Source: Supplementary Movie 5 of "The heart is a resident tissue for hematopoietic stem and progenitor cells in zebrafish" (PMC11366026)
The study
The authors use live imaging, photoconversion tracing, heart culture and single-cell sequencing in zebrafish embryos and larvae to ask how the endocardium, the inner lining of the heart, relates to blood stem and progenitor cells.

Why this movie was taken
To follow individual endocardial cells over time in a beating heart. A live larva, 72 h post fertilization at the start, is held in agarose with tricaine, which keeps the heart beating. Tg(kdrl:nls-mCherry) (magenta) labels nuclei of endothelial cells, including endocardial cells; Tg(cd41:GFP) (green) labels blood stem/progenitor cells (weak) and platelets (strong). Light sheet, one optical plane; heartbeats recorded at 200 frames per second for 1.5 s per plane and synchronized, repeated every 30 min. Printed clock: 0 min in the first frame, 60 min in the last. The first frame shows both colours, the last only green. A yellow asterisk marks a location the authors point to, in the ventricle's inner curvature. No scale bar seen.

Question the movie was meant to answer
What is the cd41:GFP status of individual endocardial cells over the recording, and where do these cells lie?

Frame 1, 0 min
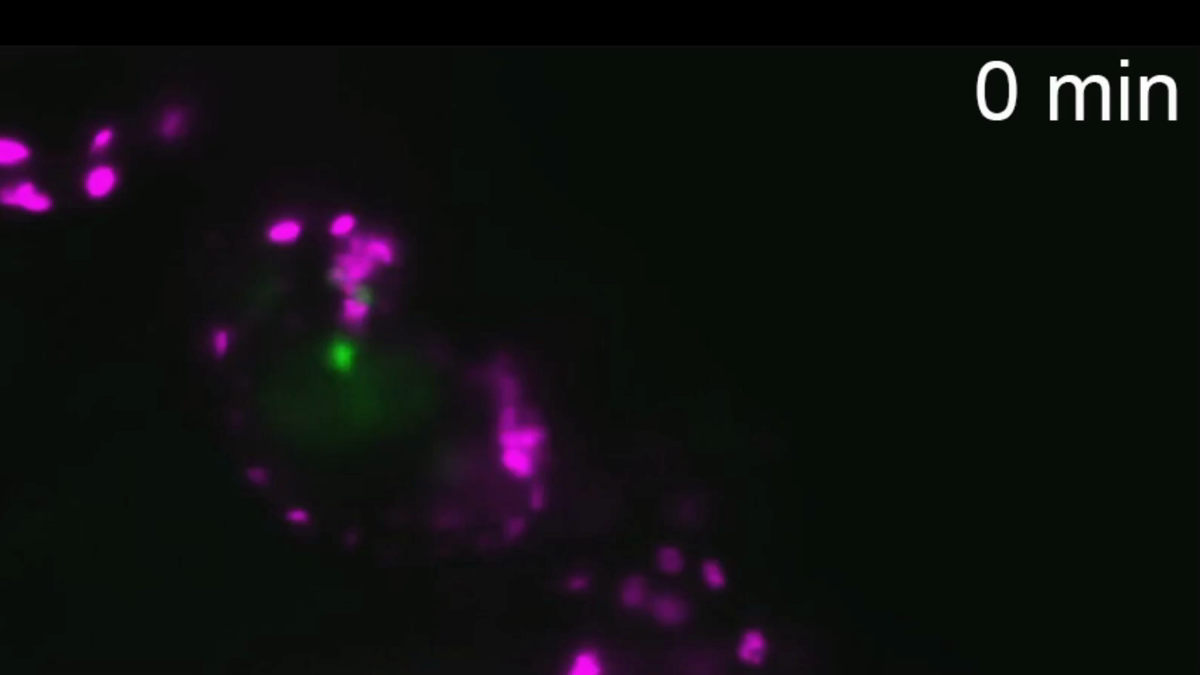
The larval heart at 72 h is a looped pump with two chambers, its muscle lined by endocardium, a single sheet of endothelial cells that faces the blood. At the canal between the chambers this lining is, in other work, being remodelled from cushions into valve leaflets at about this age (PMC8794269). Tricaine stops the body from moving but leaves the heart pumping, so synchronizing the heartbeats allows the same cells to be compared every 30 min. kdrl:nls-mCherry marks endothelial nuclei, while cd41:GFP is weak in blood stem/progenitor cells and strong in platelets (thrombocytes in fish). The experiment asks whether individual endocardial cells carry or gain cd41:GFP, which would suggest that the lining has some blood-forming character.

At 0 min the endocardium appears as widely spaced nuclei along the chamber wall and two crowded groups, probably where the lining folds at the inner curvature or valve regions. Most nuclei show no detectable GFP. Two weak GFP spots lie within or against one crowded group, so they could be endocardial cells expressing cd41 or blood cells resting on them; one optical plane cannot separate these. A brighter GFP-positive cell sits just beyond that group, without clear nuclear mCherry; it could be an attached thrombocyte or a cell that has lost, or never had, the endothelial label. The faint haze in the lumen is probably out-of-focus or passing blood, not a cell.

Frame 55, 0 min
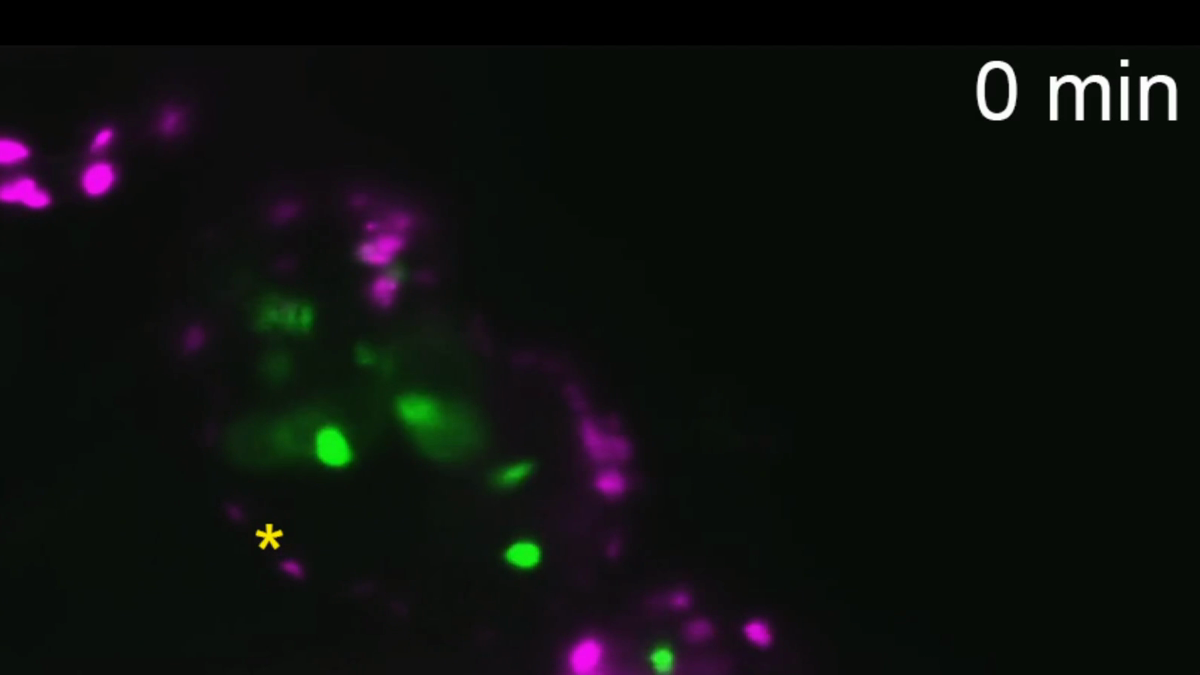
The heart goes through part of a beat here, so the unchanged clock means milliseconds have passed, not minutes. The chamber first stays small, its far-wall endocardial nuclei drawn inward, then fills abruptly: the lining stretches, those nuclei swing outward, and several strong cd41:GFP cells appear in the lumen. They lack nuclear mCherry, change position between frames and look smeared or striped from motion, so they are most likely thrombocytes arriving with the blood rather than endocardial cells switching on the reporter; a beat is far too short for new GFP to be made.

The bright cell noted just beyond the crowded group soon disappears, so it was probably passing through the plane rather than firmly attached. By contrast, a weak GFP spot stays beside the crowded nuclei as they move, which favours a cell in or stuck to the wall, though overlap in depth remains possible. At the newly marked inner curvature of the ventricle, the nearby endocardial nuclei show no detectable GFP.

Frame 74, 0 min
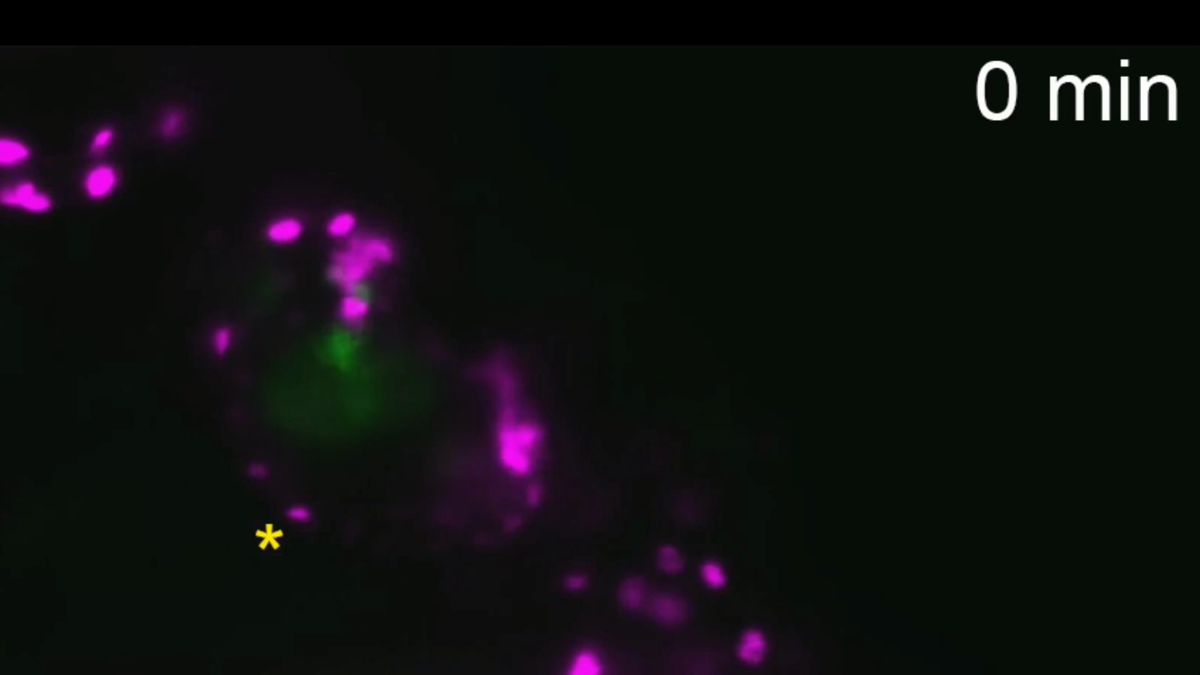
The ventricle passes from filled towards contracted. Its far-wall endocardial group draws inward throughout, and the nuclei near the marked inner curvature follow with a smaller shift that speeds up towards the end. The strong cd41:GFP cells rearrange and thin out until a small one is left in the lumen, while a broad signal brightens near the inner curvature, probably a thrombocyte coming into focus or several close together. Free cells carried by blood would behave this way, although some may have left the optical plane rather than the heart.

The last step is not a contraction. The nuclei jump inward and the broad signal gives way to haze with one bright cell beside the crowded nuclei, exactly the opening arrangement, so the synchronized beat is restarting and nothing can be concluded from what vanishes there.

Shortly before this, a strong GFP cell briefly overlaps endothelial nuclei outside the chamber, then vanishes. It was probably passing through a vessel, so overlap in one frame does not establish endothelial cd41 expression.

The weak GFP spot beside the crowded nuclei instead persists and travels with them, strengthening the case for a wall-associated cell, though not proving it is endocardial. Nuclei near the inner curvature show no detectable GFP at any phase of the beat.

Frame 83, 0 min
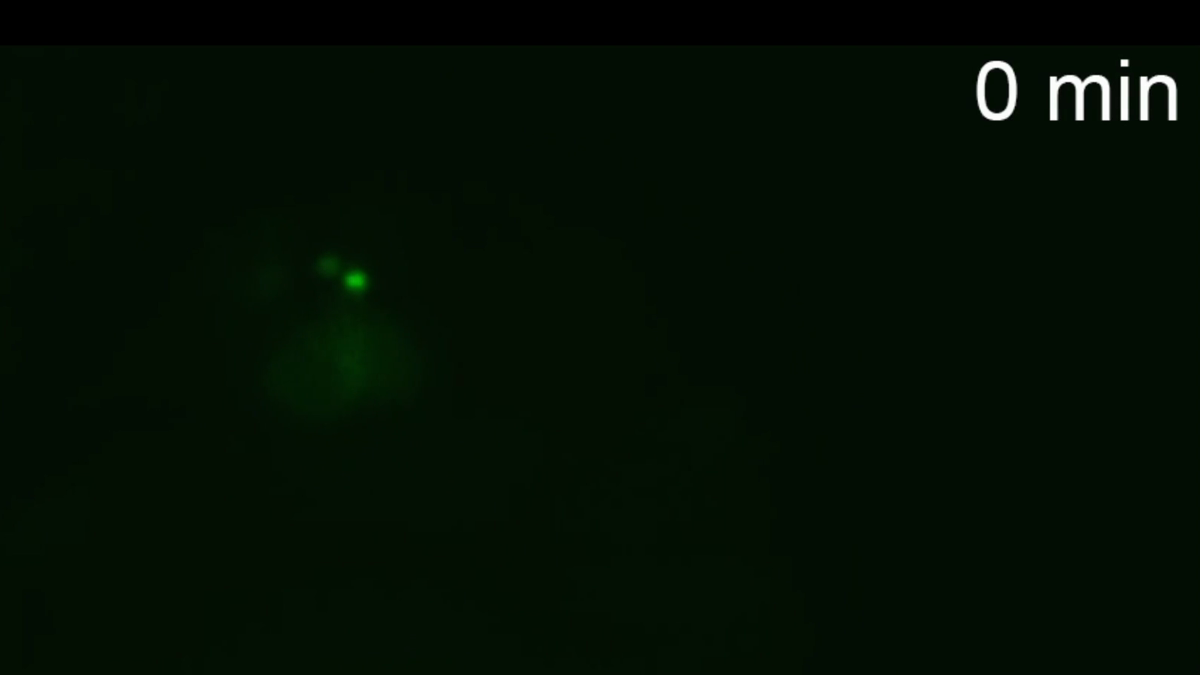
Two cd41:GFP cells keep the same side-by-side spacing and shift together over this fraction of a beat, as expected of cells held in or on the wall where the endocardial nuclei crowd, not carried by blood. With nuclear mCherry no longer displayed, both stand out, whereas the earlier notes followed only one. One brightens within milliseconds, far too fast for new GFP, so it is probably swinging into focus as the wall moves.

The strong GFP cell just beyond them blurs and is lost, while the pair remains. It behaves as it did at the start, so this is probably the same beat shown again with GFP alone, and not independent evidence that it passes through. The lumen haze keeps roughly its place and shape, so an out-of-focus source now seems likelier than passing blood.

No GFP is detectable at the inner curvature marked earlier, which suggests its cells are still cd41:GFP-negative at 0 min.

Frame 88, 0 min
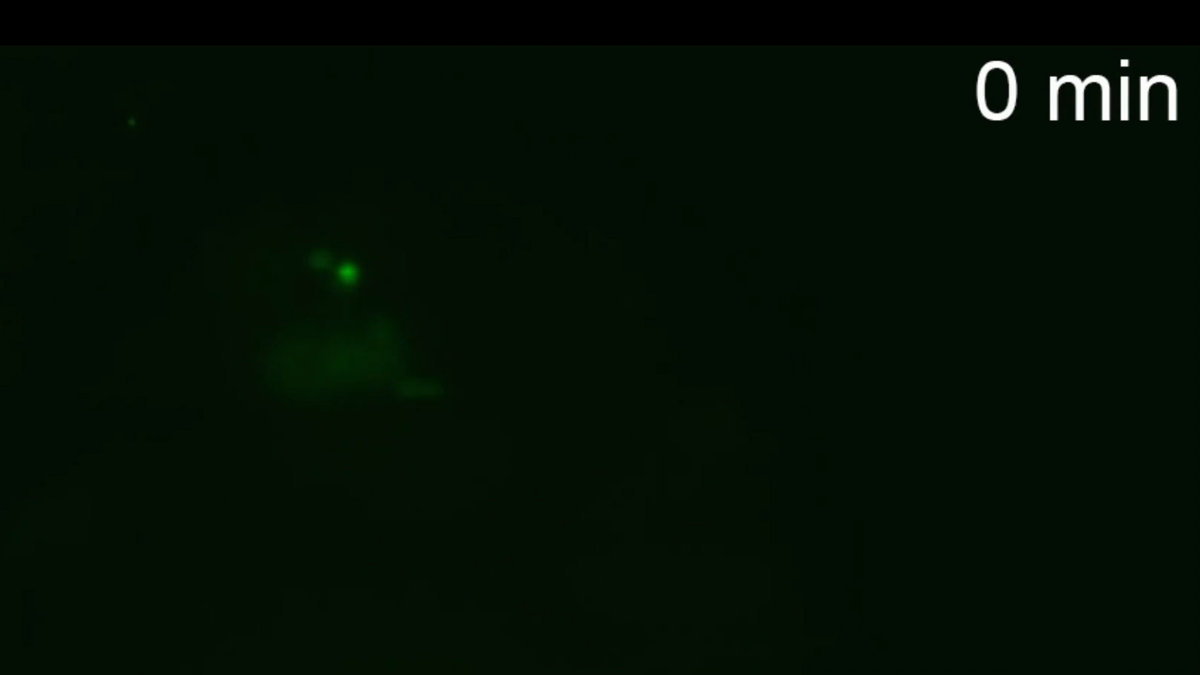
Blood is being driven through the chamber, carrying a free cd41:GFP cell with it while the wall-associated pair stays behind. Within the lumen haze, a broad GFP-bright disc appears, then tightens and sharpens as it drifts to the edge of the haze, as a cell would when approaching the focal plane. It then accelerates and smears into a short streak beyond that edge, fast enough to travel more than its own length during an exposure. It is most likely a thrombocyte swept along by the pumping heart, perhaps from one chamber toward the next, though the route is not clear from GFP alone.

This revises my last note: at least part of the haze comes from blood cells out of focus, so an out-of-focus source and blood are not alternatives. The rest flattens but remains.

The pair keeps its spacing and shifts only slightly, together. Staying put while a nearby cell is carried off strengthens the case for attachment, but without mCherry shown it cannot establish endocardial identity.

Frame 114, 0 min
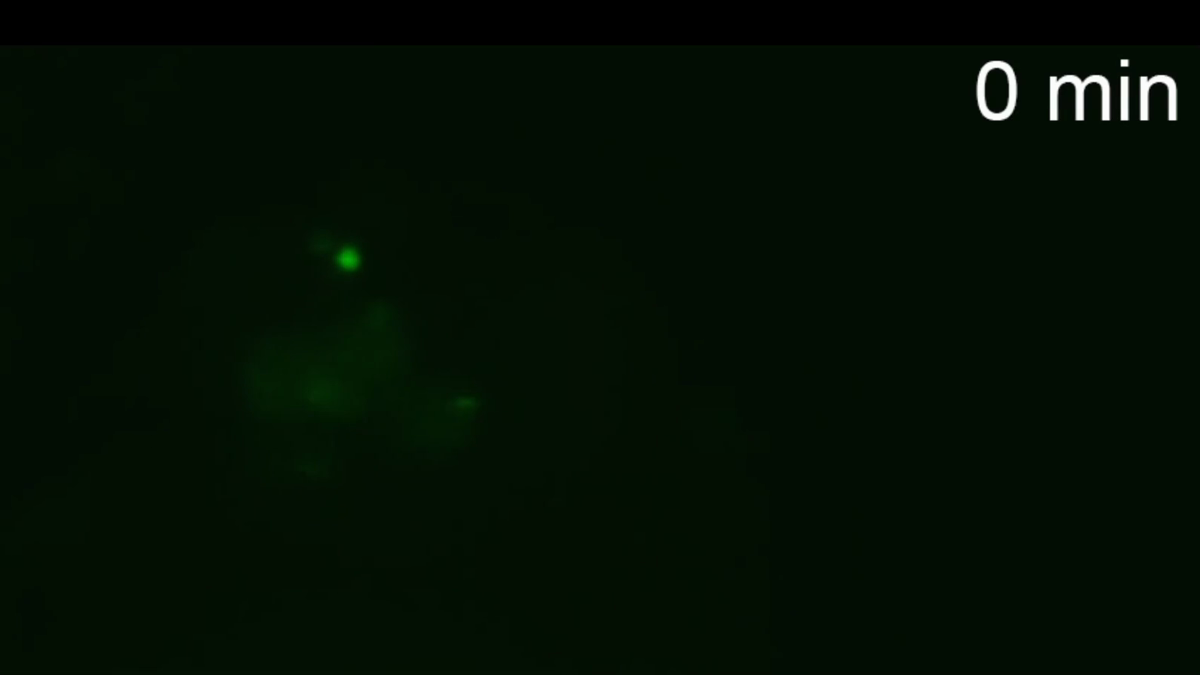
The ventricle finishes contracting and stays small with few cd41:GFP cells in the plane, then begins to refill, which is the phase the matching two-colour frames show. The streaked cell is lost first, and a dim one lingers briefly and disappears. A compact cell then appears beside the haze, and soon afterwards a streaked cell lies farther out, followed by a broad blurred cell, a bright compact one and fainter ones. Free GFP cells thus come one after another, most of them late, as flow picks up; thrombocytes are the likeliest passengers.

The haze tightens into a two-lobed bar with a small knob and keeps that form while free cells come and go, then broadens as a bright spot appears within it. I gave blood too much weight last time: its core is more likely a group of out-of-focus GFP-positive cells held in place, with passing cells adding to it.

The wall-associated pair shifts together. Its fainter member dims within milliseconds, which suggests a change of focus, not loss of GFP.

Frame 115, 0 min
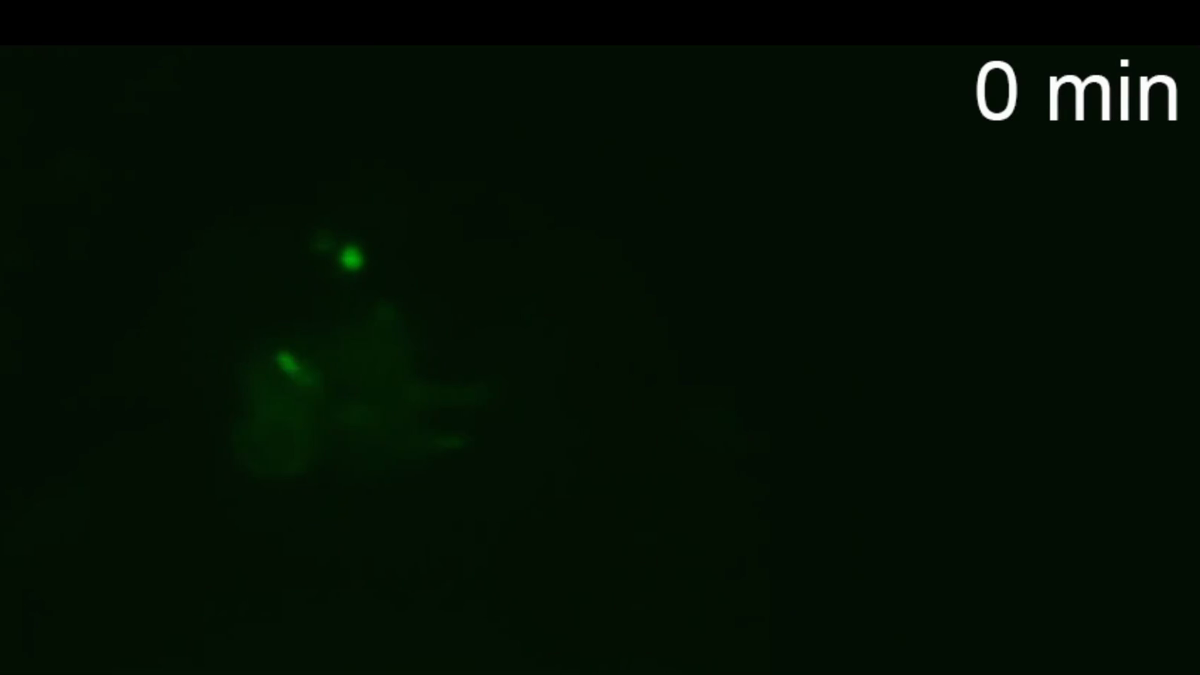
Blood is moving fast through the chamber while the wall here is almost still, which fits rapid filling, though GFP alone cannot fix the phase of the beat. The compact bright spot within the haze is no longer recognisable. A strong, elongated cd41:GFP signal with a fainter tail now lies at the chamber side away from the earlier outer cell, beside a broad blurred disc, and two dim parallel streaks extend from the opposite side. These are probably free thrombocytes smeared by flow. The streaks lie along different axes, suggesting that the blood turns within the chamber, but they do not give its direction.

The haze has spread and lost its two-lobed form; only its small knob stays in place. This weakens my last note: much of that core was probably blood cells after all, with perhaps one held cell at the knob.

The wall-associated pair scarcely moves, and its fainter member stays dim. Holding position amid such flow supports attachment, not endocardial identity.

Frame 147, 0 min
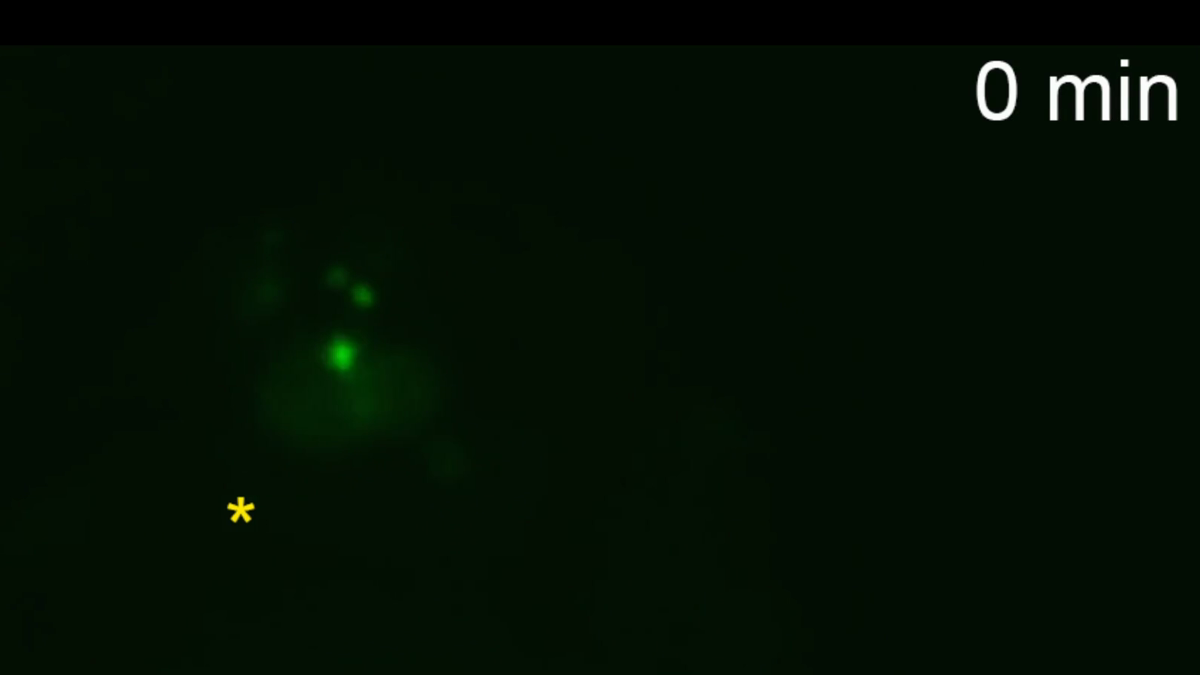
The ventricle first fills and then contracts, judged from the matching two-colour frames, and the wall-associated pair rides the wall throughout. During filling, strong cd41:GFP cells crowd the chamber, round or drawn out by motion, and change position too quickly to match from frame to frame. As contraction follows they thin out, leaving one small cell near the centre, while others appear well outside the chamber, probably in vessels. This fits thrombocytes carried in blood.

The pair swings slightly outward, then inward toward the lumen, keeping roughly its spacing. Its brighter member dims until the two are more alike, probably from changing focus.

Late in contraction a broad GFP signal brightens beside the re-marked inner curvature. It is larger than the cells of the wall and shifts as it brightens, so it was probably blood coming into focus; no stable GFP spot appears at the mark. In the final frame that signal is gone and a compact bright cell lies between pair and haze, exactly as when this time point began. This is the beat restarting, so the broad signal's disappearance does not show it being carried away.

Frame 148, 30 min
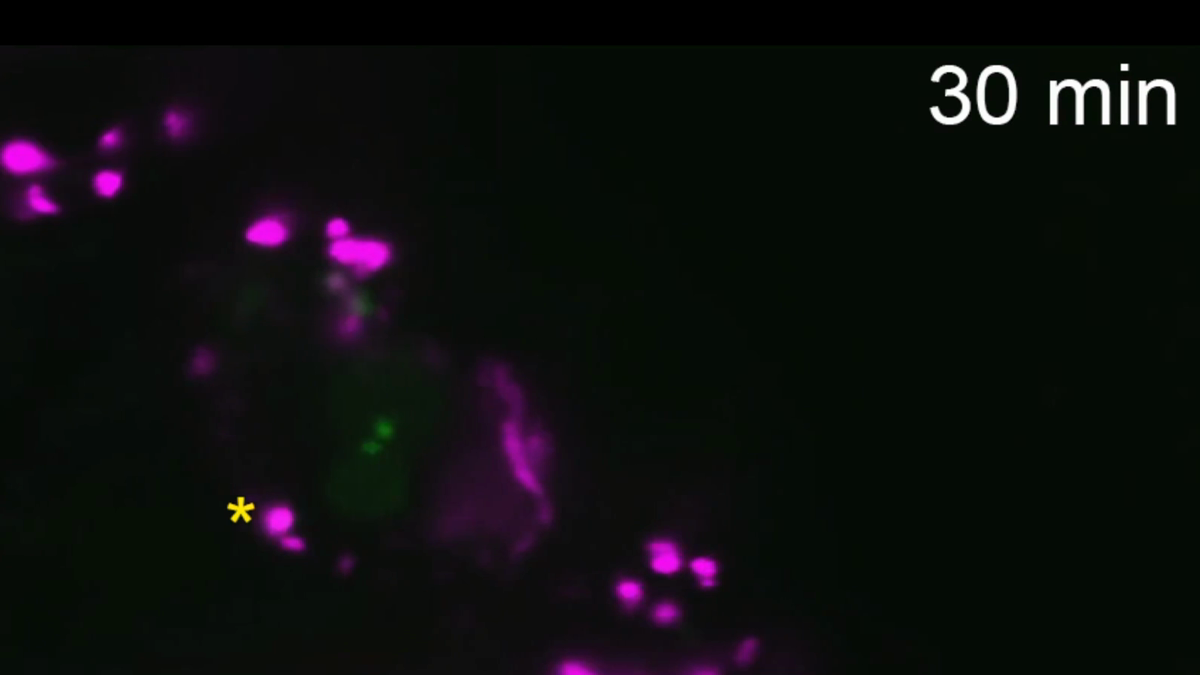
Two weakly cd41:GFP-positive cells are still in the wall after 30 min, a period of probably several thousand heartbeats. They lie beside the crowded endocardial nuclei with much the same spacing as before, so they are most likely the same pair, although no one followed them between recordings. This is much stronger evidence for attachment than holding still within one beat. With nuclear mCherry shown again, both look pale, one more evenly mixed and the other greener, as expected if dim mCherry and GFP share a cell. That favours endocardial identity, but blur from neighbouring nuclei in the same plane could also produce it. Their fainter GFP is not clear evidence of lost expression, because focus and beat phase may differ.

The strong GFP cell beyond them is gone, while two small GFP spots without detectable mCherry lie within the lumen haze, probably blood cells. The bright endothelial nucleus beside the inner-curvature mark probably carries faint GFP beneath its strong mCherry: its GFP signal is about twice that of its surroundings, whereas equally bright nuclei elsewhere stay near background, which argues against bleed-through. No nucleus there carried GFP at 0 min. Its nucleus is also larger and brighter than any seen there before, so a different cell may have entered the plane.

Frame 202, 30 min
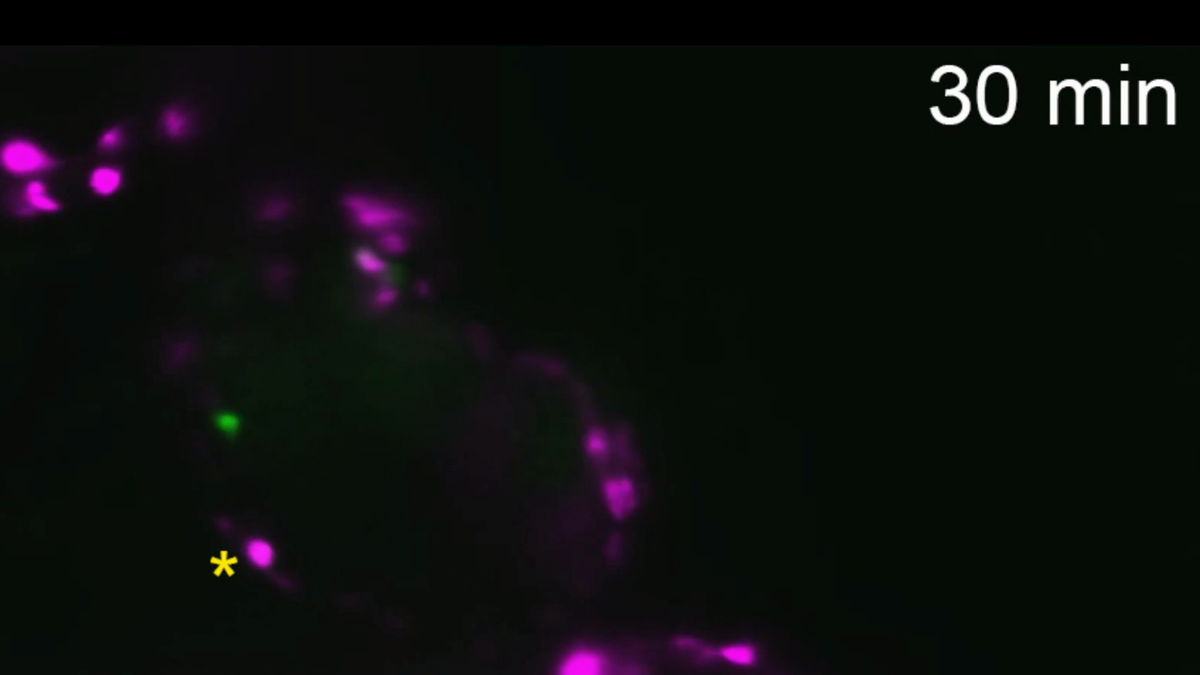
The ventricle probably completes contraction and then fills again: its endocardial nuclei draw together, pause while the lumen is small, then swing apart fairly quickly as the far wall bows outward. A cluster of endothelial nuclei beyond that wall leaves the plane as filling begins, perhaps because a neighbouring chamber shifts in the opposite phase.

The wall-associated pair travels with the crowded nuclei throughout, but its members now look different. One keeps GFP mixed with a distinct mCherry-positive nucleus, strengthening the case for an endocardial cell expressing cd41:GFP. The other brightens and dims beside that nucleus without a clear nucleus of its own, so my last note was too generous in treating both as pale; it could be an attached blood cell.

Free GFP cells give way to haze, then streaks during filling, as expected of thrombocytes in moving blood. One bright cell ends near the wall above the inner curvature, without mCherry; a single view cannot show attachment. The nucleus beside the mark keeps a faint GFP signal as it swings inward and out again, clearest when its mCherry is also sharp, so the weak GFP probably belongs to that wall cell and not to passing blood.

